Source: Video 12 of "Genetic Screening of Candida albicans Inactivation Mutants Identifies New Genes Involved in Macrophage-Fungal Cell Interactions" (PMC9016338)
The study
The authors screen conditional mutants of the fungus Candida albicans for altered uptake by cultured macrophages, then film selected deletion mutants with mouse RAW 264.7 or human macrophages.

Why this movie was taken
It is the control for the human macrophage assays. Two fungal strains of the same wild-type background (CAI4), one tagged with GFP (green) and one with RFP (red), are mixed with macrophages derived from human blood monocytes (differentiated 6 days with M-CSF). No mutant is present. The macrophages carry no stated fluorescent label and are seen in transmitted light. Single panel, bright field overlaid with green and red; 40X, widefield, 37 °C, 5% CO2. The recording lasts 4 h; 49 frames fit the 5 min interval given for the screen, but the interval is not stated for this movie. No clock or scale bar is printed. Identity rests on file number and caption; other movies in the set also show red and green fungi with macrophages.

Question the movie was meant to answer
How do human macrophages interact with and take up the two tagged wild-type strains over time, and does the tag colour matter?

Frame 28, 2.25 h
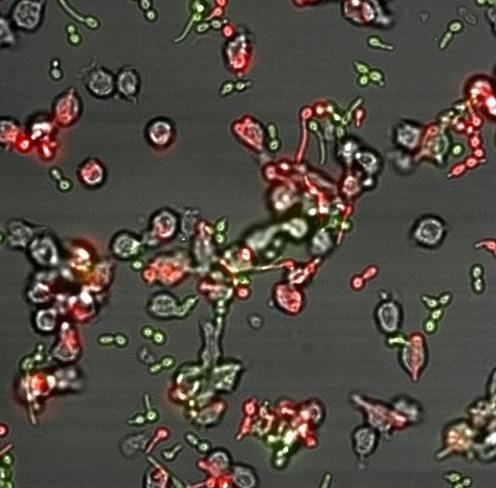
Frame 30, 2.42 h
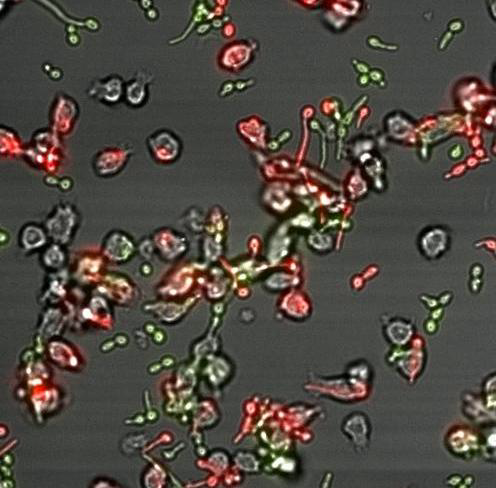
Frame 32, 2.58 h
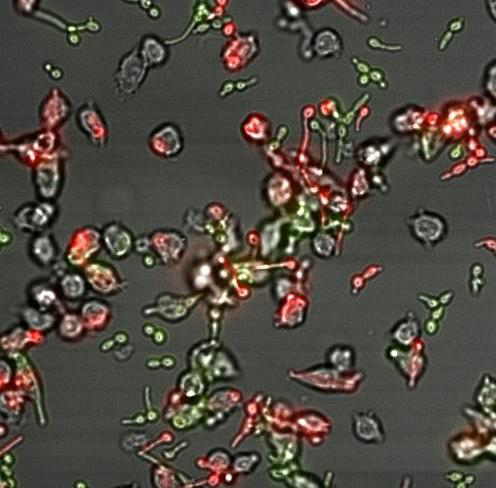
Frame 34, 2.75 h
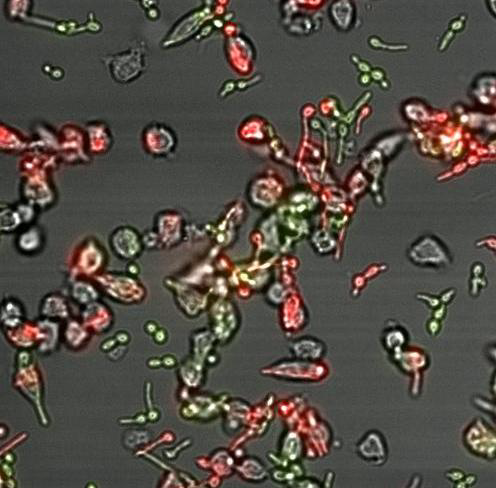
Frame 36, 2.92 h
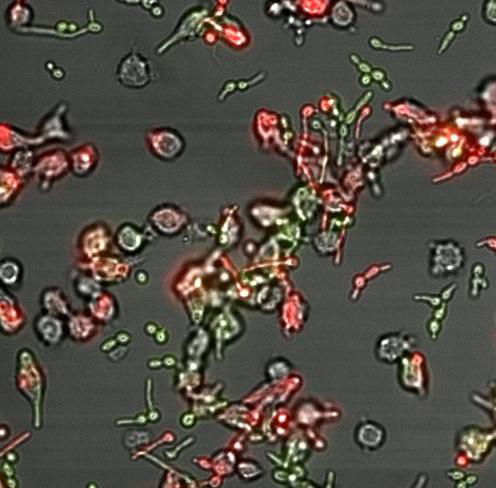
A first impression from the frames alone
Fungal filament appears to grow or unfold through a living macrophage from cargo that was earlier compact. At 2.17-2.58 h the macrophage is compact, with RFP inside its outline. It elongates at 2.83-3.08 h, shows an RFP bulge at one end at 3.17-3.25 h, and by 3.50 h a straight RFP filament projects from both sides. No contact with another RFP fungus is obvious in the sampled frames. The host still moves and changes shape to 4.00 h. The notes read this as an incompletely enclosed target being carried. The sequence also fits internal hyphal growth that stretches and crosses the host without visible lysis, or a folded hypha springing straight. Outgrowth from macrophages is known; a host still motile about 30 min after being crossed is the part worth a second look.

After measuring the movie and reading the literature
Swallowed fungus lengthens, pokes through moving macrophage
One human macrophage swallowed a short Candida germ tube that looked compact for half an hour, then appeared to lengthen faster than free fungus grows until it stuck out on both sides, while the macrophage kept moving for at least another 40 minutes.

Several needed tests cannot be run: no z-stack, membrane marker or integrity dye exists, so enclosure, membrane crossing and membrane intactness are untested. One test went against my first reading: a sudden straightening does not survive a change of threshold.

What is seen concerns one macrophage. It has no red in frames 18-21, touches a short red germ-tube cell, and contains red by frame 22. In frames 27-32 the cargo stays compact, about 15-22 pixels. It then lengthens to about 46 pixels by frame 41 and hardly changes afterwards. Ends project on both sides from frame 41, with a round bulb, probably the mother yeast, at one end and a narrow tip at the other. The host keeps moving and reshaping for the remaining 40 minutes.

A flat-rise-flat course beats a straight line at all three thresholds. Whether the rise was a jump or a ramp of 30-48 minutes cannot be settled; the ramp is favoured at two thresholds. The ramp, 2.6-4.1 pixels per frame, is about 2-6 times faster than two free fungi in the field. Peak brightness falls as length rises, as for a rod tilting flat or unbending, but summed red also rises, roughly 1.5-fold by the end, so growth or added material contributes. Growth since uptake could supply the final length. Contact with red clumps at frames 24-26 and 33 leaves a second pickup possible.

Of three isolated red-bearing neighbours measured, this host alone did it. One neighbour, followed over frames 27-45, changed apparent size by about 10 pixels with the same brightness trade-off, so focus or tilt matters; the other was measured only in frames 41-46. In Video 10 one host stretches and is pierced by eye, but measurement failed there, so there is no measured repeat. Mouse-cell movies show skewered hosts in sampled frames. Another host in this field carries a germ tube that was already long at capture.

The paper already reports fungi stretching or breaking out of macrophages after 3 h, near 10% of engulfments, and Figure 6A shows this host before and after without comment. Bain 2012 saw stretched mouse macrophages stay active with a hypha protruding. Folding by macrophages and slow early damage to human macrophages are also known. The reader's pixels hold up; growth, unbending and tilt remain unseparated, and host survival is inferred from movement alone. This is one ordinary outgrowth with an interesting time course.

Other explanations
1. Internal tip growth alone (about 15%). For: a jump is not required, late slope and final length match free growth, summed red rises. Against: the ramp is about 2-6 times the two free rates, and frames 27-32 show no lengthening.
2. Active folding by the host followed by release (about 15%, inside the best reading). For: macrophages fold hyphae (PMC8053999). Against: no bent filament is resolved; tilt or focus fits equally well.
3. Second fungus picked up from the touching clump at frames 24-26 or 33 (about 15%). For: contact is visible, red merges in those frames, summed red is higher afterwards. Against: frame 34 sum (14.2k) barely exceeds frame 31 (13.8k); growth suffices. The reader's statement that no contact is obvious is not secure.
4. Filament above, below or only partly enclosed (about 10%). For: it runs beside the clear round body in frames 44-48, and another host grips an already long germ tube at frames 22-26 and carries it. Against: red lay within the outline for over an hour first.
5. Drift, splice or tracking error (under 3%).
Rivals partly overlap, so the figures are approximate.

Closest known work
Nearest: PMC3430864, opened in full (Bain 2012). Mouse J774.1 cells: hyphal growth inside the host, tip-first non-lytic expulsion within about 40 min, and partial engulfment with extensive host stretching while the host stays viable and active. Same: a hypha protrudes from a host that stays active. Differs: cell line, 1 min frames, and complete expulsion (not seen here). They had not seen complete expulsion in primary human macrophages.
PMC8053999, passages opened (Bain 2021): macrophages fold hyphae, human cells included in the assays; folded hyphae grow more slowly. No straightening-then-crossing was found in the passages read.
PMC6189146, passages opened: human macrophages; intracellular hyphae pierce the membrane (counted at 10 h), and damage rises only slowly over the first 10-12 h.
PMC4363425, searched within: only a Methods passage was returned.
Abstracts only: PMC6134096, PMC10581180, PMC5897098, PMC8602704.
Left as new: one length trace in a primary human macrophage with faster-than-growth lengthening before projection; a detail of a known behaviour.

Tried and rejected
My first fit favoured an abrupt step, but it compared only line and step models at one threshold; adding a ramp model and two thresholds removed that claim. A straight-line increase over the whole track is rejected at all three thresholds. The Video 10 host could not be measured because red merges with its cluster. Fixed thresholds also merged neighbours in the main movie. Automatic neighbour tracking failed and was replaced by local measurement. Drift and repeated frames were checked. Video 11 was not counted. Lengths stay in pixels because the Figure 6 scale bar implies oddly small cells.

